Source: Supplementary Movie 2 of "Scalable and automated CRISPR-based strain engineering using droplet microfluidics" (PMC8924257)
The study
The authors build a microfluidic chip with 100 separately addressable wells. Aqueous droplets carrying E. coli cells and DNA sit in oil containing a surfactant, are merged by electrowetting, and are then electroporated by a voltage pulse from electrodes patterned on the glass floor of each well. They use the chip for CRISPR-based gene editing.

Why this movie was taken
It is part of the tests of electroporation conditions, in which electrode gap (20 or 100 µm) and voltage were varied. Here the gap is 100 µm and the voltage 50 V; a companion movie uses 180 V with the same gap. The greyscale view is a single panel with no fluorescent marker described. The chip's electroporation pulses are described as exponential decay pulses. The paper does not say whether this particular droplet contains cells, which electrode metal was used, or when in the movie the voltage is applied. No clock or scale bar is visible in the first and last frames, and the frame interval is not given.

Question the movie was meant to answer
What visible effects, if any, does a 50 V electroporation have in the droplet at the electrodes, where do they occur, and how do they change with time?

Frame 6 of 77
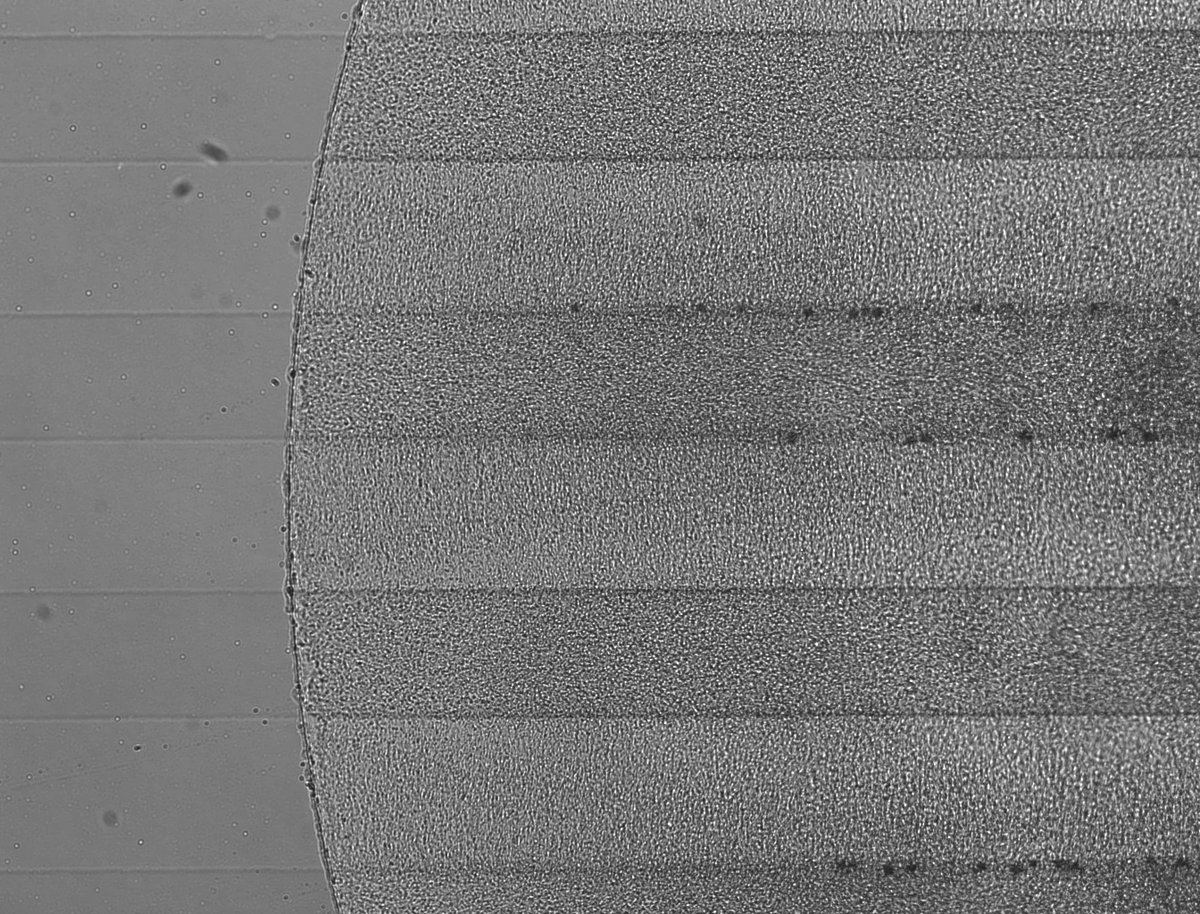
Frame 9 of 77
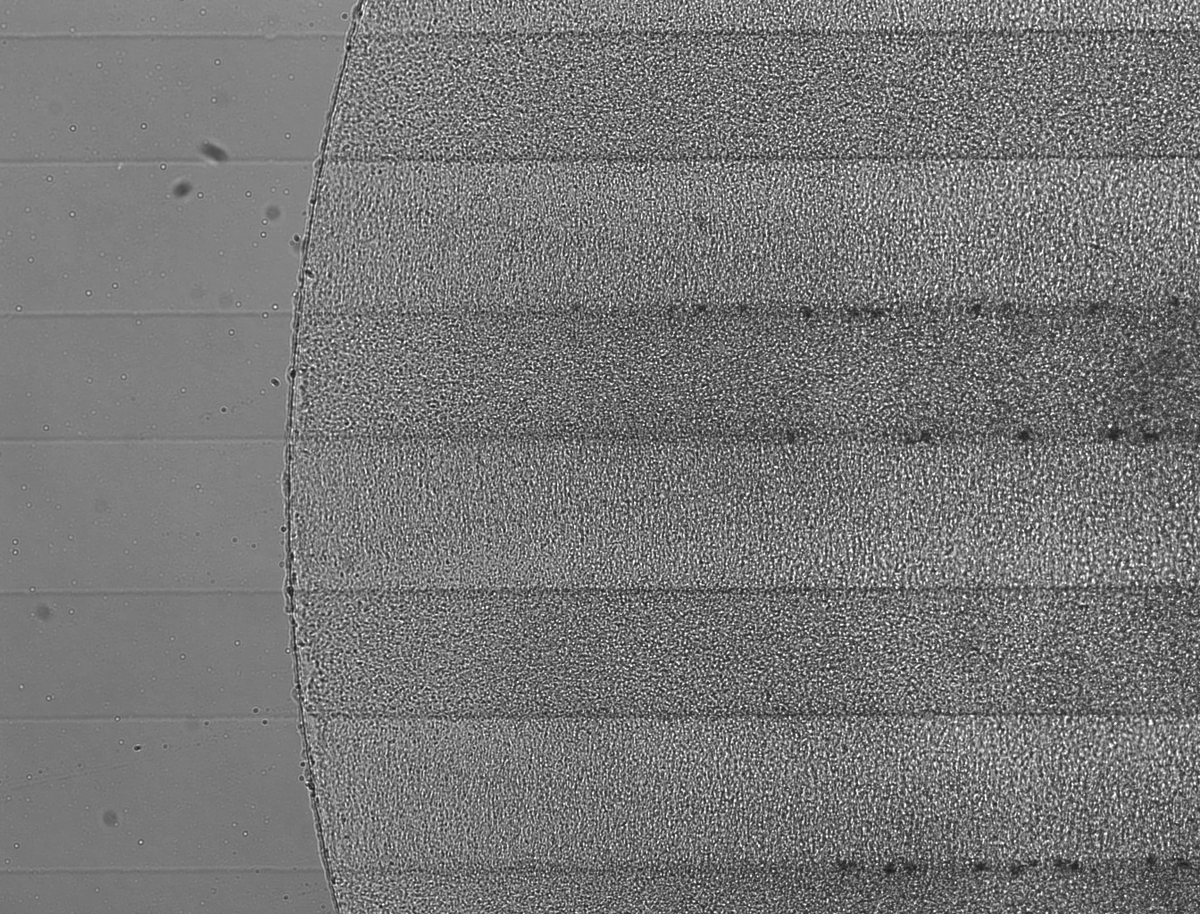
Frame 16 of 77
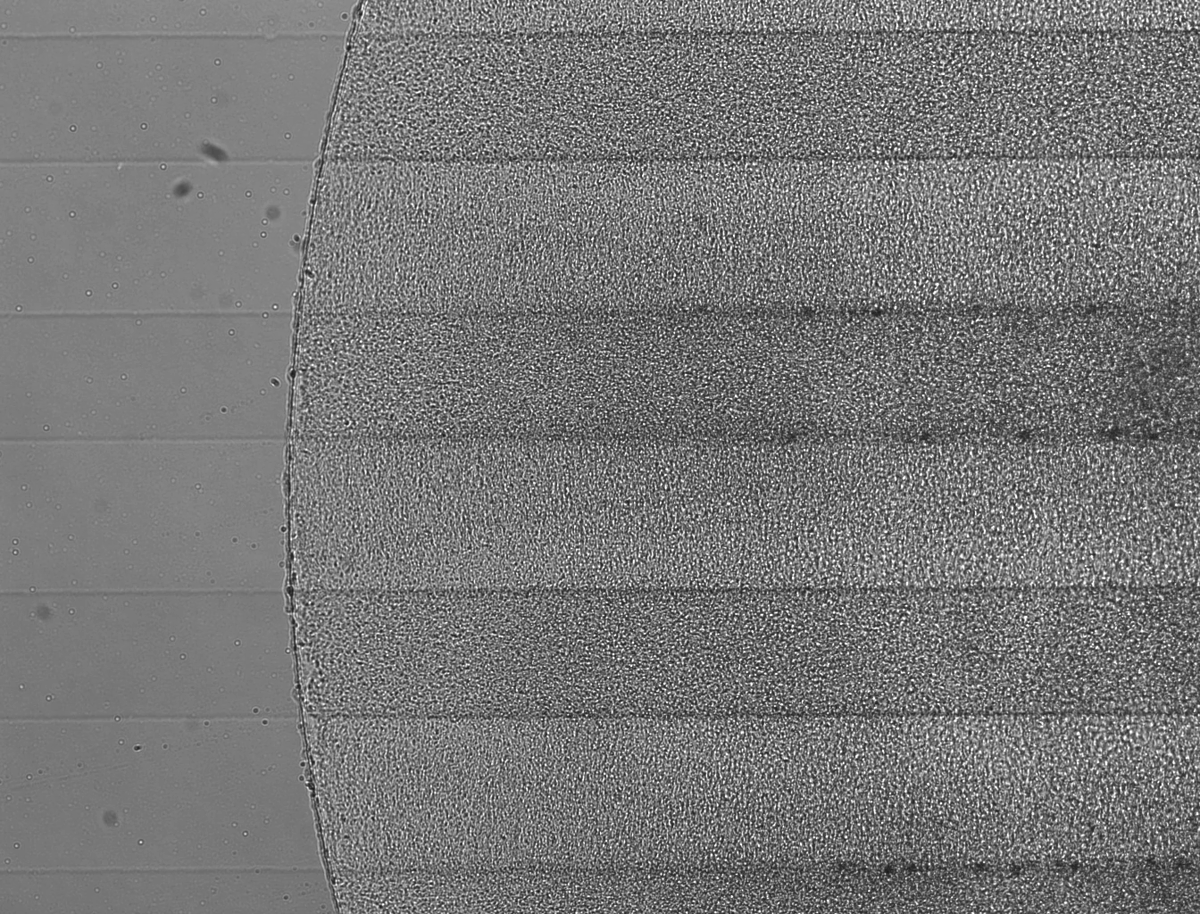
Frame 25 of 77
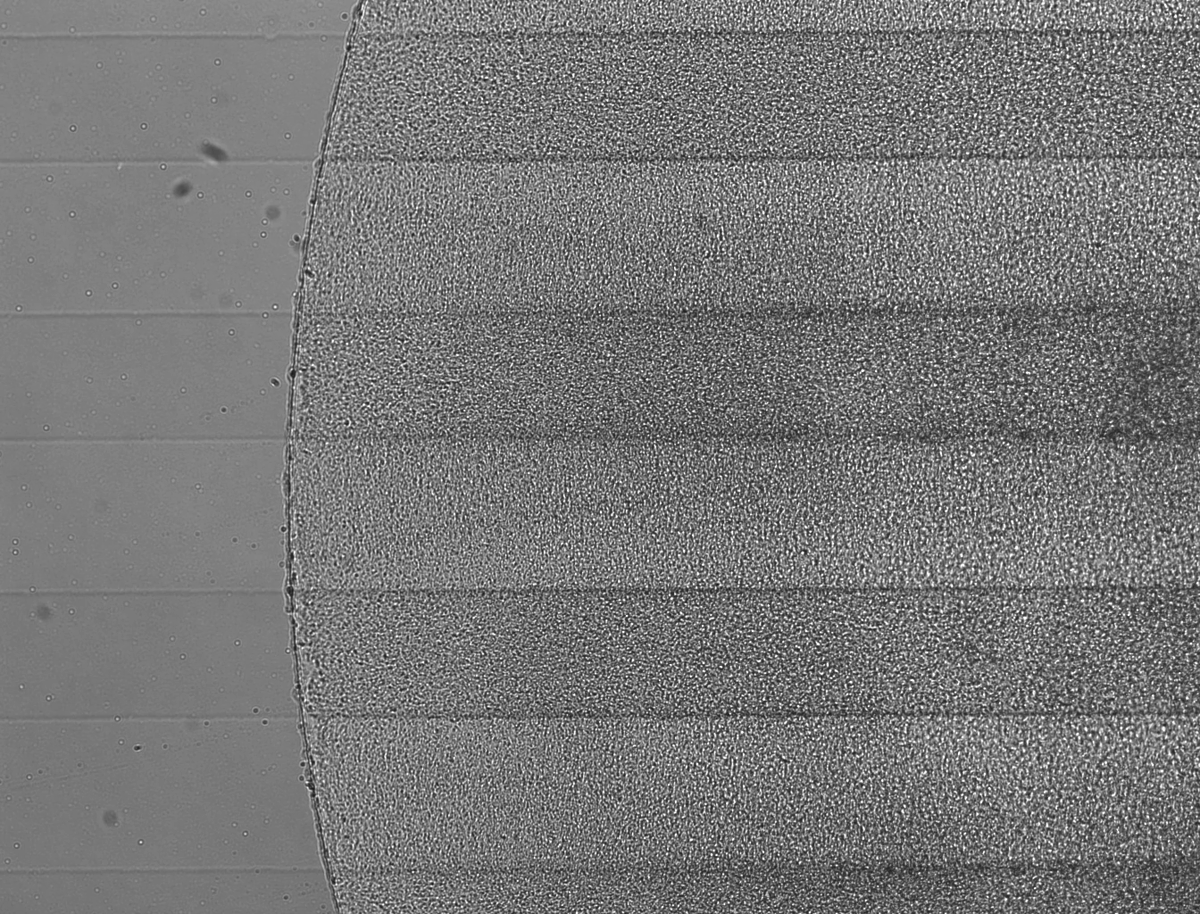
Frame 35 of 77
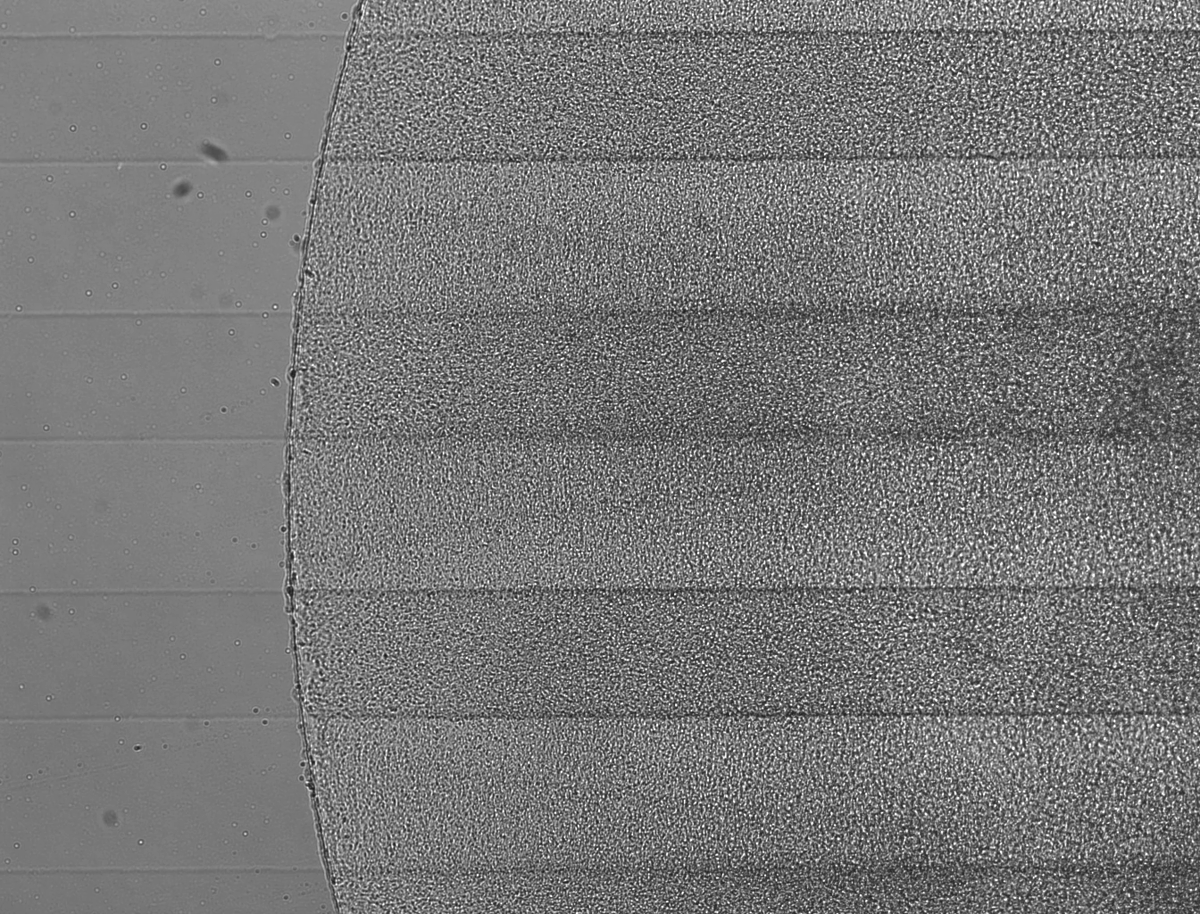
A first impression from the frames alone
Edge-to-edge order in the gaps outlasts both pulse and bubbles; possibly field-formed cell chains. Seen: at frame 6 the grain in every gap abruptly lines up from edge to edge. It weakens slowly, by roughly half according to the notes, and is still present at frame 77, while the grain keeps rearranging. Established: free micrometre-sized rods usually lose orientation by Brownian rotation within seconds, and polarised cells can also attract end to end into chains along a field. Inference: besides crowding or a residual field, the texture may be chains of cells that stay loosely attached rather than individually turned rods. Single cells are not resolved, so these cannot be separated. Slow loss of order would mean the pulse leaves a structural memory that could affect how cells respond to a second pulse.

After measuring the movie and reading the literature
Aligned bacteria stay aligned after a shock
In one movie, a single 50 V pulse lined up the crowded E. coli suspension in all three gaps between electrodes, and about 40% of that added order was still there about 8 seconds later, after most bubbles had gone; slow turning of rod-shaped cells is the likeliest reason, but the cause was not tested.

What is missing comes first. A cell-free droplet, beads, dilutions, and a logged or shorted voltage would be needed to name the cause. None exists here, and the slow decay was seen in one movie of one pulse; the only comparable movie does not repeat it cleanly.

In that movie the grain of the dense E. coli suspension turns, within one frame, into streaks from electrode to electrode. The order score jumps in 3 of 3 complete gaps from 0.02-0.04 to about 0.29, then falls to about 0.14 at frame 77, leaving 39-43% of the added order. Late excess is positive in 29 of 30 gap tiles, but in only 13 of 30 electrode tiles and near zero in oil. Bubble pixels fall by about three-quarters by frame 30. The first reader's observation is right.

The order is not a frozen picture: frame 77 is nearly uncorrelated with frame 6, and late difference images are aligned in gaps only. Against this, at frames 21-40 the changing part was less ordered than the common part, so slow cells may contribute.

SI Fig. 1 implies about 9 frames per second (inference). The decay then has a part of about one second and a slower part of 10-29 seconds, which a plateau would fit almost as well. Rods freed from a field lose orientation at rates that fall with length cubed (PMC6015062); I estimate one second for 3 µm and twelve for 8 µm. Movie 3 shows rods of mixed length. Ordinary slow rotation can thus account for most of it, though less order survives in the three rightmost columns, which crowding alone would not predict if cells are denser there.

Chains: correlation along the field reaches 3-5 µm just after the pulse in 3 of 3 gaps and 0 of 3 electrodes. It fades more than the order score in every gap, yet a trace remains in 2 of 3. Lasting chains are neither shown nor excluded. Late drift matches background, which speaks against a residual DC field but not an AC one.

Movie 3 goes against a simple memory. Its gaps are aligned before the pulse, without decay for 45 frames; afterwards the upper gap falls below its earlier level, and the lower gap regains order unprompted.

The source discusses bubbles only. Electro-orientation is known (PMC6444996). What remains new is the persistence after an electroporation pulse; an effect on a second pulse is untested.

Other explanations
1. Field-formed chains that last: about 15%. For: an on-axis correlation ridge at 5-8 px (3.3-5.3 µm) appears at frame 6 in 3 of 3 gaps (0.027-0.040) and 0 of 3 electrodes; a small excess over pre-pulse remains at frames 65-77 in 2 of 3 gaps. Against: its surviving fraction is about 0%, 35% and 24% (my arithmetic), below the order score in every gap; single aligned rods plus defocus could give it; no clear bead-like chains were seen in the cleared part of Movie 3. Not excluded, not shown.
2. A field still present: about 13%. DC is weakened: late gap drift is within about 0.04 px/frame, like the pre-pulse background (injected 0.15 px recovered as 0.13), and early motion is away from the anode. AC or leakage gives no net drift and is not excluded; Movie 3's regrowth favours it.
3. Flow alignment: about 6%. In Movie 2 drift fades within about 10 frames while order stays; in Movie 3 flow continues.
4. Stuck or very slow cells: about 4%. For: 69-81% of texture variance is common to a 20- or 37-frame window, and at frames 21-40 the changing part is less ordered (0.09-0.13) than the common part (0.18-0.22). Against: at frames 41-77 the changing part is as ordered (0.14-0.17 vs 0.14-0.16).
5. Optical or compression artefact: about 2%. Against: gap specificity and texture replacement. For: gaps and electrodes already differ by about 0.08 before the pulse.

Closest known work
Nearest opened: PMC6444996, electro-orientation of elongated cells in microchannels, shown with AC on swimming Euglena, citing E. coli work (Choi 2006, not opened). Same: elongated cells turn along the field. Differs: no dense E. coli droplet, no electroporation pulse, no measured relaxation afterwards. 
PMC6015062 (opened): rods oriented by pulses relax by rotational diffusion, with multi- or stretched-exponential decay for mixed lengths. Same: physics and decay shape. Differs: dilute non-living particles, birefringence, milliseconds.
PMC6187656 (opened): pearl chains and ellipsoid alignment under dielectrophoresis. Same: chain idea. Differs: passages read deal with modelling; none on persistence after the field.
PMC9414362 and PMC5371777 (not opened; openings only): pulse bubbles; AC chaining of phytoplankton.
Left as new: the seconds-long persistence of order after an electroporation pulse in a dense E. coli droplet, seen in one movie. Openly licensed search only.

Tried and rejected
Single exponential to baseline (worst residuals). Frozen texture or compression carry-over (rejected). Stuck cells as the sole source (not favoured, mixed evidence). Residual DC field (weakened). Lasting chains by correlation ridge (not shown, not excluded). Movie 3 as clean replicate (rejected). A check gave no output and was rerun as checks.

